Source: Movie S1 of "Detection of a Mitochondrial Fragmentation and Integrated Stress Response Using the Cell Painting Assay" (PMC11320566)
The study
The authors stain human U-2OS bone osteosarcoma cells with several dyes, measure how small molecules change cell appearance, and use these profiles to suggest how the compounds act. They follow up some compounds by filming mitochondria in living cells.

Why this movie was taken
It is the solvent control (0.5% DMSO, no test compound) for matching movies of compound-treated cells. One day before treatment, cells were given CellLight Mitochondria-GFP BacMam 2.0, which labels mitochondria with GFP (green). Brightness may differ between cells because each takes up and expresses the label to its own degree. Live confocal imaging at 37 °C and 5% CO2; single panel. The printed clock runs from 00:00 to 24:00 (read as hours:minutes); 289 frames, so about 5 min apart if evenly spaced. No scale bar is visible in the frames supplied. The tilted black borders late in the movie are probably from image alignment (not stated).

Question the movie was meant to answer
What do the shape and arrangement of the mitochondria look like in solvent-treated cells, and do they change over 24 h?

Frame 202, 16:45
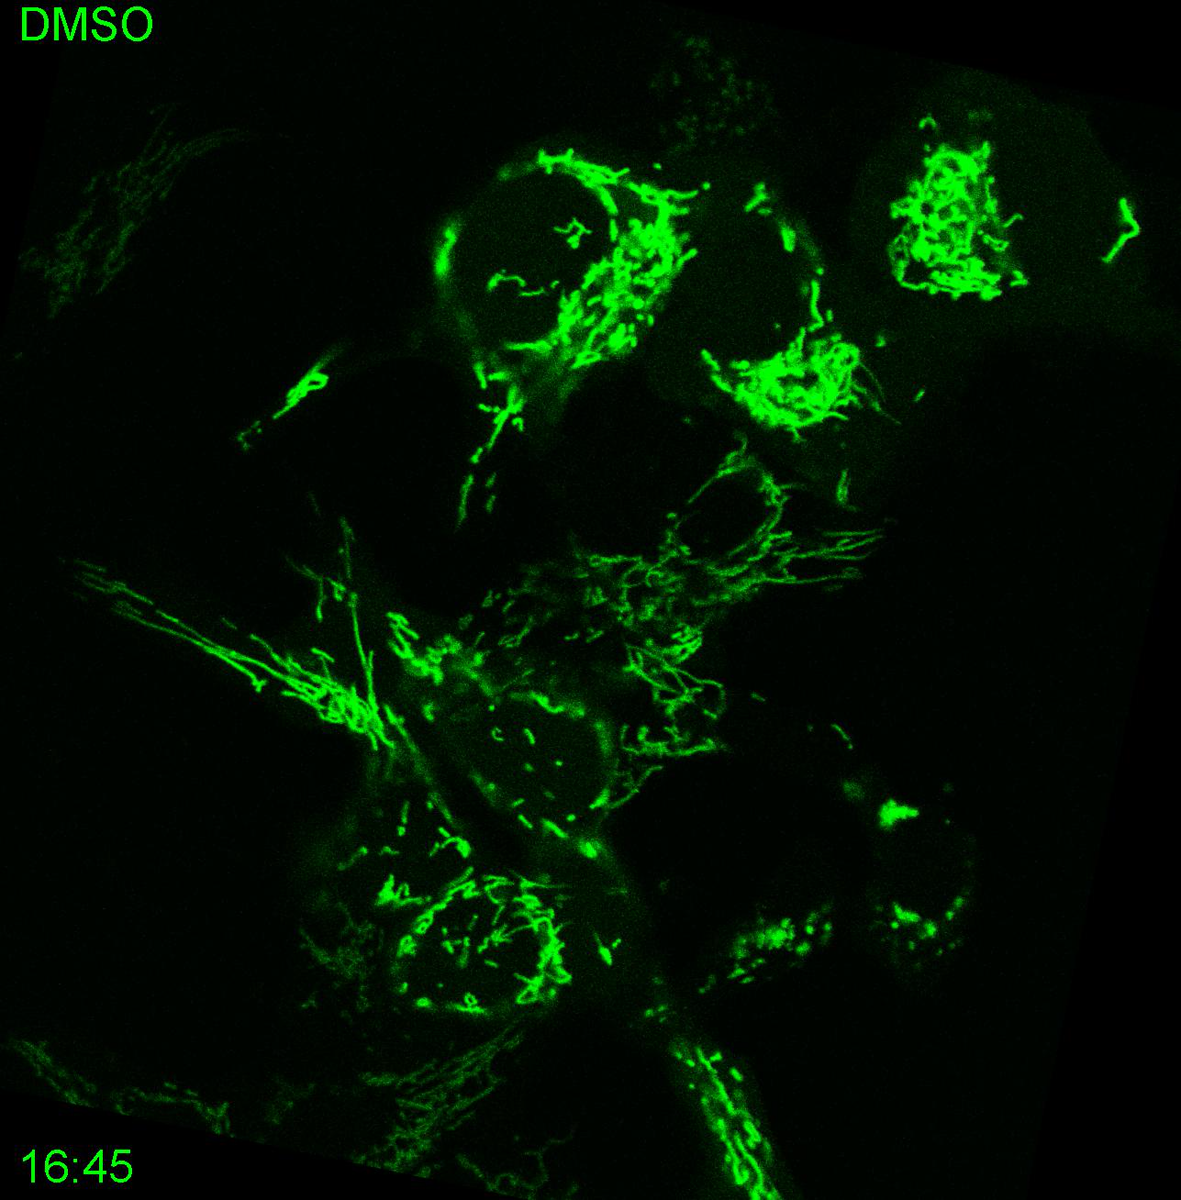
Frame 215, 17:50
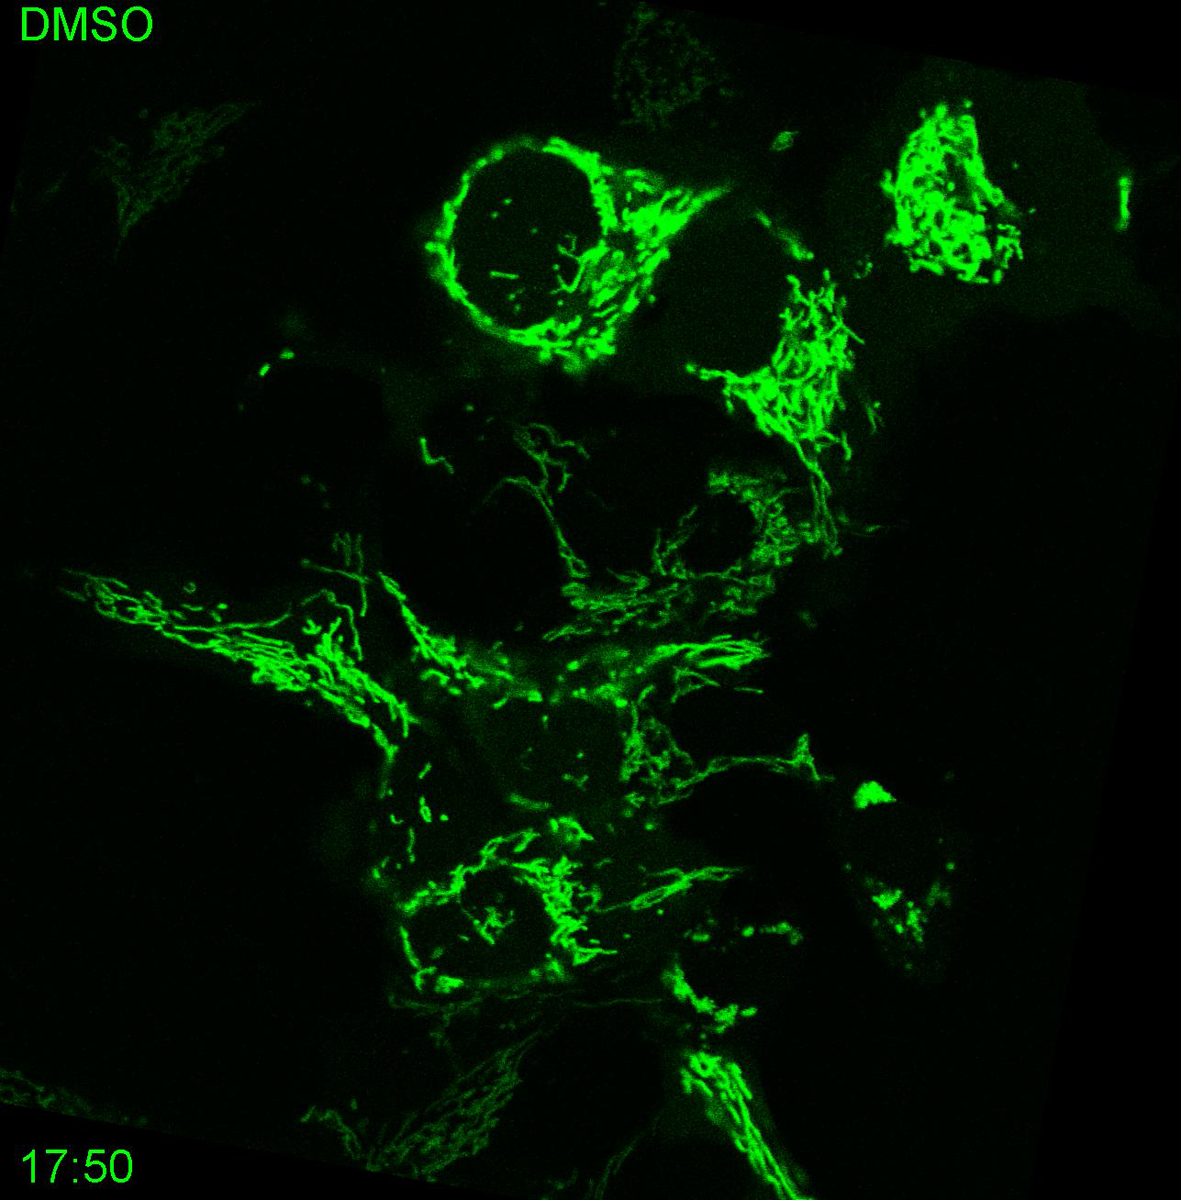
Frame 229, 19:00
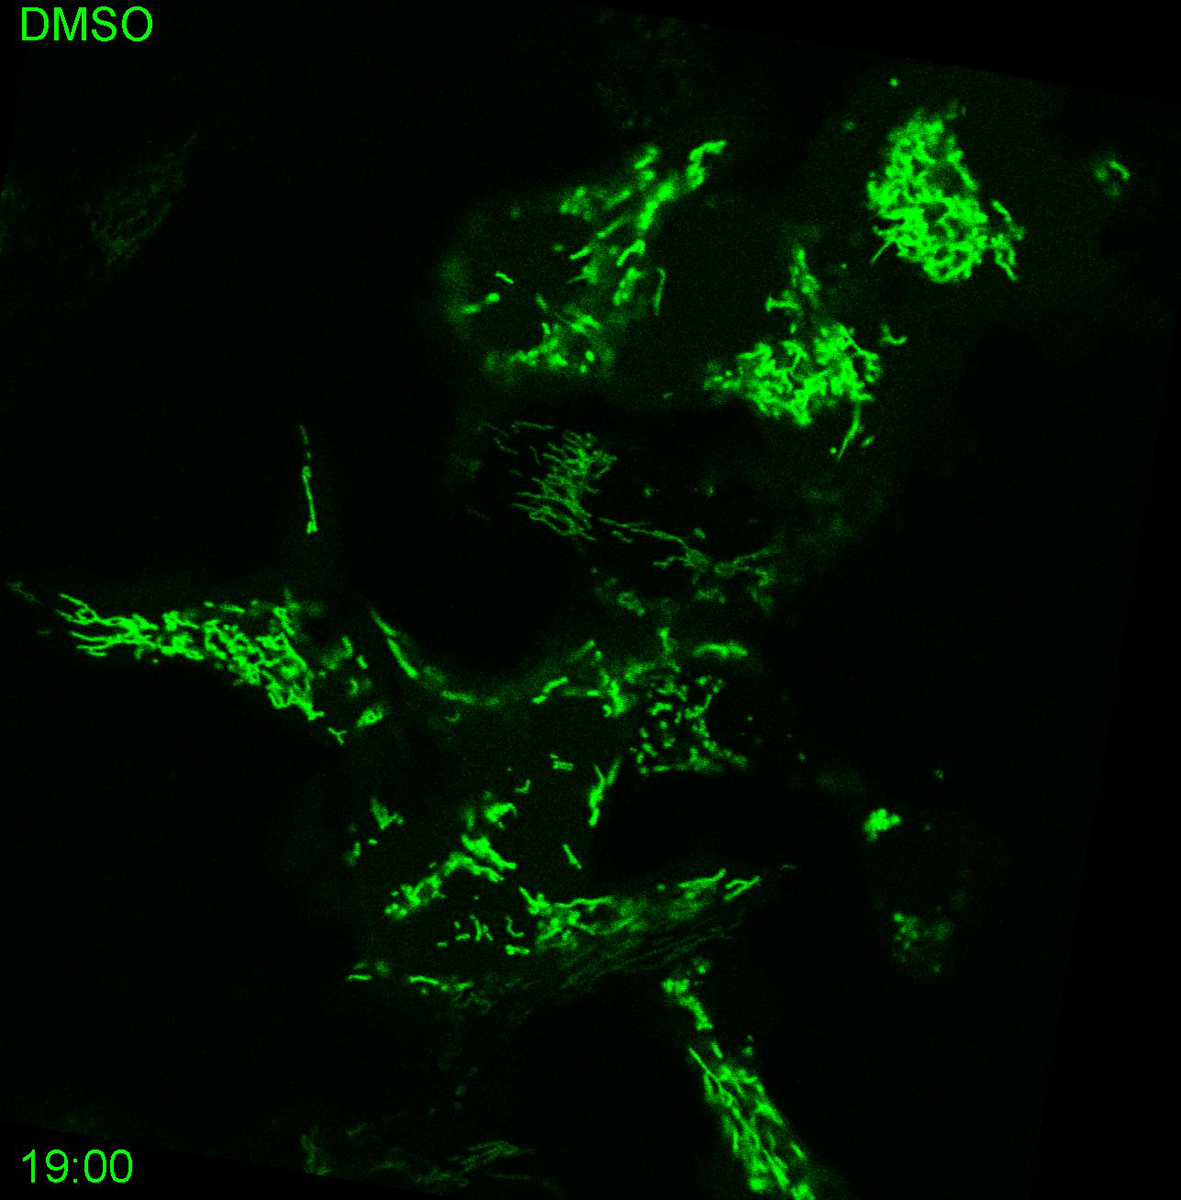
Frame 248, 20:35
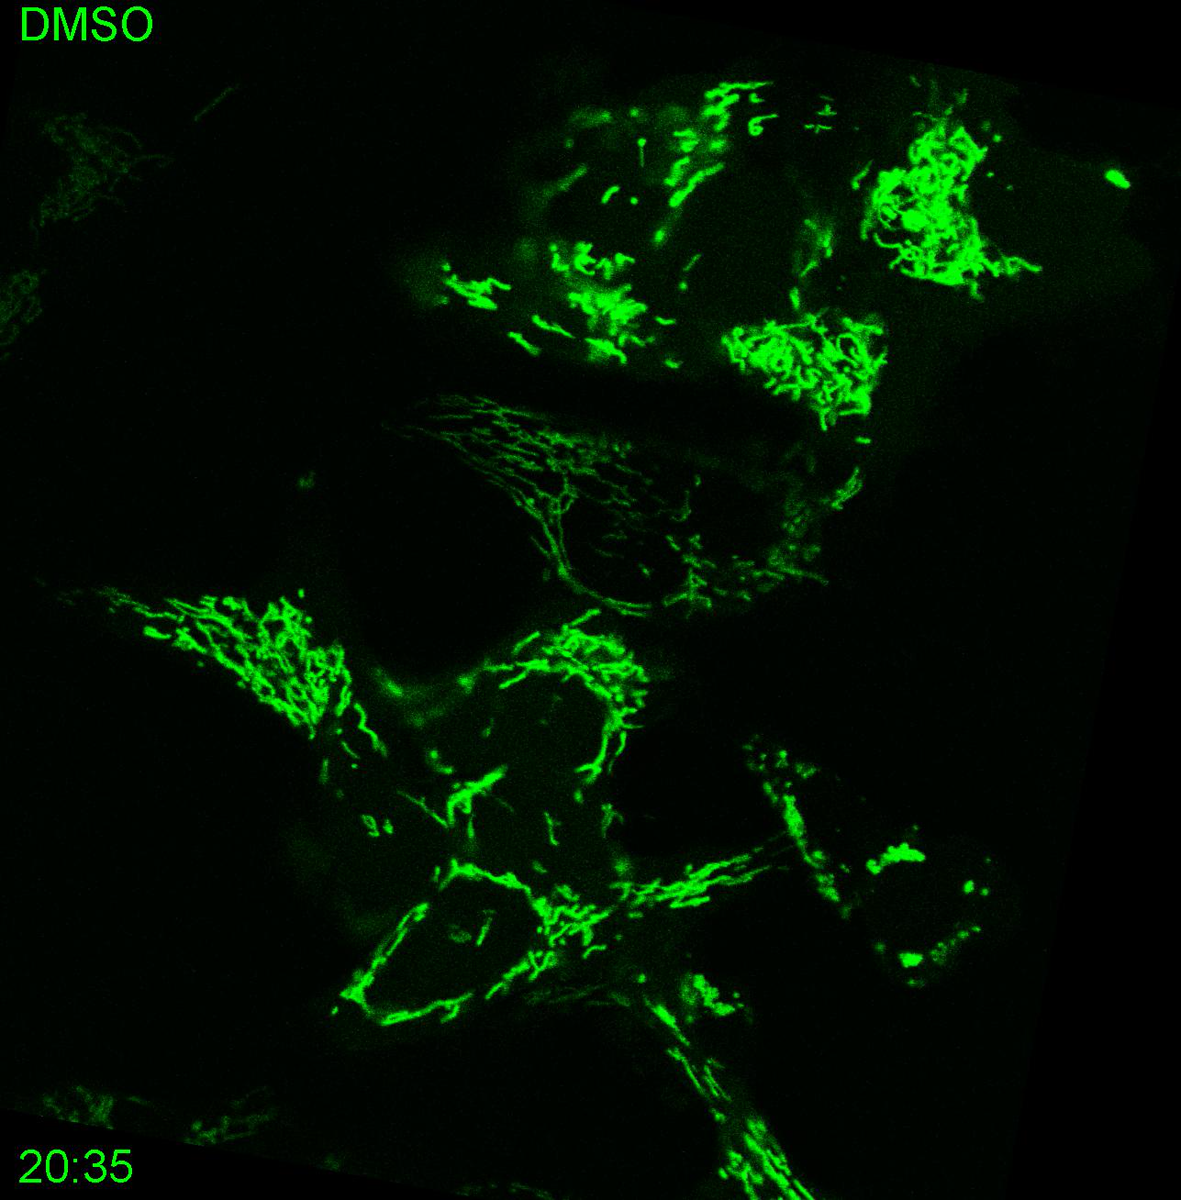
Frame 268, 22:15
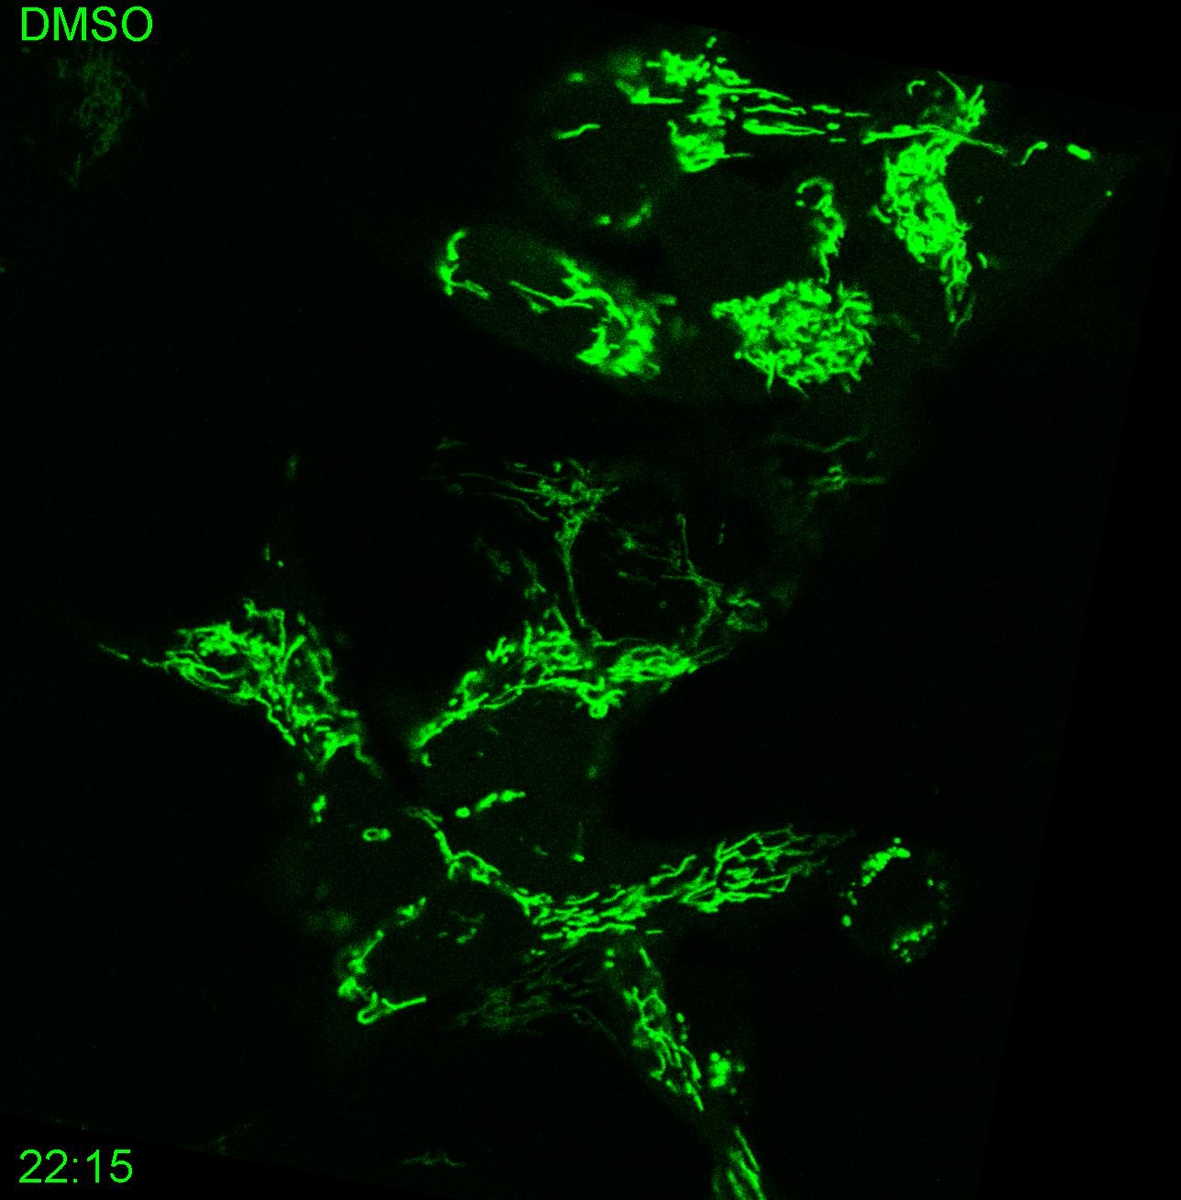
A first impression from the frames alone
One cell turns its tubular mesh into dots within about 20 minutes while adjacent cells stay tubular. The notes record an intact mesh and arm at 18:35, breaks by 18:45 and sharp dots by 18:55, with no long tubules seen afterwards. The dots stay in focus where the mesh had been, and nearby processes remain tubular, so a field-wide cause such as DMSO, medium or illumination alone fits poorly. Rapid DRP1- or OMA1-driven fission after a calcium rise or loss of membrane potential is known from other systems. Here that cause is inference. A switch this abrupt in a solvent control could be mistaken for a compound effect.

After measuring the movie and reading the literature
One control cell's mitochondria break into dots
In a drug-free control film, one cell out of one measured changed its mitochondria from a thread-like mesh to short dots within about 20 minutes, and the dots remained for the nearly 2 hours it could still be followed; the cause was not tested.

The change is real in the one cell counted (1 of 1, one movie). At 18:35 a dim cell between the lower and far-right groups has a branched mitochondrial mesh with an arm. Breaks show at 18:40-18:45 and by 18:55-19:00 most of it is separate dots. The share of mitochondrial length in pieces longer than 40 pixels falls from 0.67 to 0.25. One of 86 simultaneous, overlapping control tiles falls as far, and it lies on this cell. The measure also follows the known ciclopirox effect.

No test of cause could be run: there is no z-stack, membrane-potential, calcium or caspase signal, or light control.

Several measurements speak against a simple reading. Median fragment size hardly changes; it is the long pieces that vanish. Focus drifts just then, and about nine tiles off this cell, in the lower group, also break up somewhat. Drops as large occur in 0.8% of tile-times across the movie. Focus may therefore exaggerate the speed. It is unlikely to explain everything: signal is kept, edges stay about as sharp, the footprint overlaps from frame to frame, and dots persist by eye to 20:55 as the cell moves. Afterwards it cannot be followed.

The contrast with neighbours needs correcting. The left and lower processes and a dimmer upper cell keep long filaments, but the two nearest cells looked dotted by 14:55. Their measured change was modest, from an already low 0.30 to 0.17-0.25, so they are not counted as further abrupt events.

The best explanation, about 55%, is stress fragmentation in a susceptible cell. Repeated 488 nm scanning is the leading candidate, purely by inference; uneven response does not exclude an even exposure, since thresholds differ. Slight thickening hints at rounding as after uncoupling (PMC5762872), but does not separate this from DRP1 scission; DRP1 and OMA1 cannot be read here. Early apoptosis is the main rival (PMC6851089), weakened by about two hours of continued movement. Local actin-driven fission recovers within minutes (PMC5056443) and does not fit.

The source paper says DMSO mitochondria are elongated, and Figure 3 shows only tubular controls; its death assays are population averages. So the event is unreported there. Its use is a modest caution about judging single cells; the compound movies differ clearly, with all three ciclopirox cells fragmenting over hours and GSK-J4 cells fragmented from the first frame. Abrupt stress fragmentation is well known; what remains new is one incidental example without a demonstrated cause.

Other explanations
1. Early apoptosis/other death programme, about 20%. For: similar speed after BAX recruitment (PMC6851089); mitochondria of the nearby round cell later collapse into clumps; DMSO wells show low non-zero caspase/PI signal. Against: cell moves for about 2 h without blebbing seen. Fate unknown after 20:55.
2. Focus/plane change as the whole explanation, about 10%; likely contributes to the apparent speed. For: simultaneous drift and about 9 off-cell tiles falling >=0.2. Against: kept signal, overlap, sharp dots, persistence by eye after the upper cell again shows long filaments. No z-stack.
3. Different cell moving in, about 2%. Against: 81-97% overlap and traceable right edge in 226-230.
4. Mitotic fission, about 3%. Against: no rounding or division seen, lasts about 2 h.
5. Actin-wave fission, about 3%. Against: local, re-fuses within minutes (PMC5056443).
6. Contact with a fragmented neighbour, about 3%. For: arm ended beside the round cell from about frame 204. Against: the tubular lower process touches that cell in frames 256-289 and stays tubular.
7. Other/unknown, about 4%.

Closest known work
Nearest: PMC5762872 (opened): CCCP makes tubular mitochondria globular within 10 min, in MEF and HeLa, without fission. Same: speed and rounding. Differs: uncoupler added. Left as new here: only an incidental example in one DMSO-treated U-2OS cell, cause unknown.
PMC6851089 (opened): rapid whole-cell fragmentation within about 20 min after BAX recruitment. Differs: apoptosis induced.
PMC5056443 (opened): local reversible fragmentation in unstimulated HeLa/COS-7. Differs: local, transient.
PMC11853634 (opened): laser phototoxicity alters mitochondrial shape. Differs: red dyes, fibroblasts with restricted fission, pearl necklace form.
PMC6277708, PMC8718804, PMC4673287 (search abstracts only): blue-light fission/apoptosis; blue light affects motility; TRAIL fragmentation.

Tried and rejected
Rectangular region with global threshold: noisy, neighbours included; replaced by polygon and local threshold. Statistics script crashed on missing values, rerun. The fixed polygon is invalid once the cell moves (signal falls from frame 234), and the right-hand box after about frame 209 loses a cell and gains other cells, so its late rise is not recovery. The claim that all three cells of the group switch in the same abrupt way was dropped: index for the other two went only 0.30 to 0.17-0.25. Spread by contact was looked for and not supported.

